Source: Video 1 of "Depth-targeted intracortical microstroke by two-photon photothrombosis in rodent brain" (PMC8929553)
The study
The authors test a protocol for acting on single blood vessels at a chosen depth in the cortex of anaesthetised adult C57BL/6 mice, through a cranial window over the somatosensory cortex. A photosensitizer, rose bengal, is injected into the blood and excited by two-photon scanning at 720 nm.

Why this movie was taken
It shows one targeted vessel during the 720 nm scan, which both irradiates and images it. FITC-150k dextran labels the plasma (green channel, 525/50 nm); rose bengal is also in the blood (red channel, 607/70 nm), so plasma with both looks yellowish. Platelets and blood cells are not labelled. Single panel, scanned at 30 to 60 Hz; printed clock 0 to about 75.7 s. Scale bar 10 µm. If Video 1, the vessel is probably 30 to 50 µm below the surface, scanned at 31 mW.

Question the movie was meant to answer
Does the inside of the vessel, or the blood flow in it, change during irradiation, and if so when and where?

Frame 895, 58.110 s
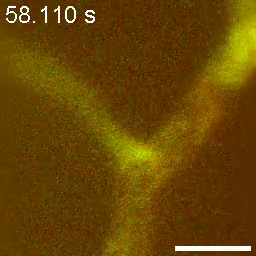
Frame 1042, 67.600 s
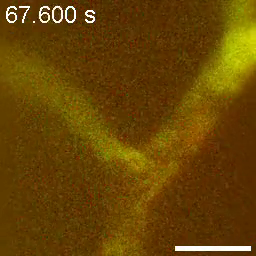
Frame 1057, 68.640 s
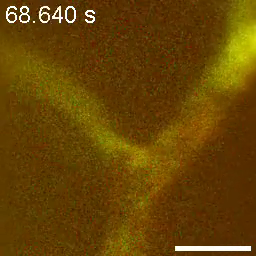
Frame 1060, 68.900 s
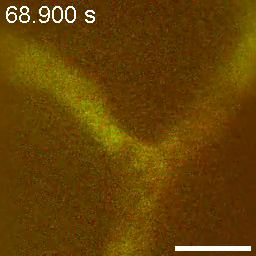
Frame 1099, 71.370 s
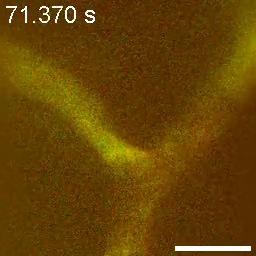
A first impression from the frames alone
The final plug arrives as a rose bengal-rich, dextran-excluding body instead of growing in place. Seen: a cell-sized body with relatively high rose bengal and low FITC-dextran enters from the far end near 57.6 s, slides to mid-arm by about 58.2 s and keeps its place to the end; no cell is seen to cross the arm afterwards. Simple dextran exclusion would lower both signals, so dye is probably bound to it or inside it. Inference: a leukocyte, a platelet clump shed upstream or a light-damaged cell jams a lumen already narrowed by deposits. Capillary occlusion would then need a primed narrowing plus a passing stiff or sticky cell, so its timing would be partly chance. Autofluorescence or a product of rose bengal photochemistry is also possible.

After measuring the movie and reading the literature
A dye-rich body arrives as capillary flow stops
In one mouse brain capillary being clotted with light, a body about the size of a small cell, redder than the plasma around it, slid in and lodged just as passing blood cells ceased to be visible; similar red bodies were already passing through another vessel from the start of its scan, but what they are is not known.

What could not be tested comes first. Neither the identity of the body nor its role in the block can be decided here: no cell label, no single-dye movie, one event. In the only other clotting movie, no red body was held in the clot (0 of 1).

The vessel is a Y-shaped capillary branch 300 µm deep, Video 2 of the paper, not Video 1. The first reader's observation holds. At 57.46 s the far end of the right arm is ordinary plasma; at 57.59 s a dextran-poor, relatively red body is there. It moves to mid-arm by 58.2-58.5 s and stays to the end. Passing dark cells lower both colours along one line; the body lies about ten standard deviations off it. Red rises only from 39.5 to 44.1, green falls from 54.2 to 32.9. So it is not just a hole in the plasma, though most of its colour is missing green.

Its arrival coincides with the end of visible cell traffic. Downstream, 53 dips began before 57.6 s with no gap above 3.9 s; none follow for 11 s, until the whole arm dims. Yet the arm had narrowed since about 50 s, flow was already less variable upstream, and the distal arm reddened gradually. The body may be the last step of a block under way, or may have stopped with it.

Video 1 bears on its origin. Red-excess streaks pass from 0.39 s and are found in 48 of 275 sampled frames before 27 s, none in the sign-reversed control, without increase. Such bodies are therefore not built up by the scan in that field. That the body in Video 2 is of the same kind is inferred; earlier red flashes in this movie are too brief to help. Leukocytes are natural candidates; damaged red cells (Fig. 1e), platelet clumps and autofluorescence remain open.

The paper describes platelets and red cells building the clot, says this one formed within 40 s and shows it red at the end. Figs. 1-3 and S1 do not show the body, and the movie shows dips until 57.33 s. The nearest paper, PMC10581236, suggests a neutrophil role in such blocks from tissue fixed at 4 h; PMC8395146 saw labelled leukocytes plug a few capillaries in another injury. New here is one live arrival and arrest.

Decisive test: repeat with labelled neutrophils and platelets, and each dye alone, over many vessels, and ask whether block time follows arrivals.

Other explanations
1. Photodamaged red cell with bound dye (0.25). For: red-tinted material among dark cells in Fig. 1e. Against: Video 1 red bodies at 0.39 s with no rise; damage from earlier scans in the same animal, or upstream irradiation here, is not excluded.

2. Platelet clump or embolus (0.25). For: size fits, platelets are the paper's stated clot former, and the finished clot in this vessel is red. Against: red bodies in Video 1 before any visible deposit.

3. Autofluorescence or photoproduct as the only red source (0.1). Not testable with these two channels.

4. Growth in place (0.05 for the mid-arm patch). Contradicted by the track; the gradual distal red shift does look in place.

5. Artefact of scaling, bleaching, compression or focus (under 0.05). Far-end R/G 0.73-0.74 in every later window; 0 reversed-sign blobs in 583 sampled frames. A focus or position change at 68.8-71.4 s lowers the signal, after which the body reappears at the same place.

6. Exclusion of both dyes: excluded by the R-G line.

7. Coincidence: the arm was closing anyway and the body merely stopped with the flow (0.35). It cannot be separated from cause with 1 event. (Rivals 1-3 concern identity and 7 concerns cause, so the figures do not sum to one.)

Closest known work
Nearest, opened at selected passages: PMC10581236, multiphoton rose bengal block of capillaries. Same: method, dye, flow read from rose bengal, RBC speed and flux keeping their relation until complete block, and Ly6G overlapping VCAM/platelets at 4 h, from which a neutrophil role is suggested. Differs: fixed tissue hours later. Left as new: one live arrival and arrest of a red, dextran-poor body at the moment distal dips end, and red bodies passing from the start of Video 1.

Opened at selected passages: PMC8395146, leukocytes labelled with rhodamine 6G plug a few capillaries after subarachnoid haemorrhage. Same: capillary plugging seen by two-photon imaging with a red leukocyte dye and FITC plasma. Differs: known marker, other injury, no irradiation; the authors find it infrequent.

Not opened: PMC6828708 (adherent neutrophils and venular clots), PMC10495839 and PMC11710767 (capillary and neutrophil stalls).

Opened: PMC8929553, source, red finished clot only. Abstract searches gave no report of rose bengal-rich circulating leukocytes; weak evidence of absence.

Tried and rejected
Scaling, bleaching and drift: background changes by under 3 units, far-end R/G constant. Dye exclusion alone: rejected. 2D segmentation with one global line merged regions; replaced by a pre/post map. First Video 1 detector had a large sd; replaced by a per-pixel fit with reversed control.

Earlier red transients in this movie (16 sampled frames, 60-264 px) were then followed: most lie at the junction or stem, only frames 217, 341 and 747 hold one in the right arm proper, each for a single frame, and they cannot be tracked. They do not establish earlier passing bodies here. My first report leaned on frame 747; that is withdrawn as support.

Search for red bodies held in the Video 1 clot: none; during 33-42 s its small-blob control is no longer clean (14 red, 6 reversed).

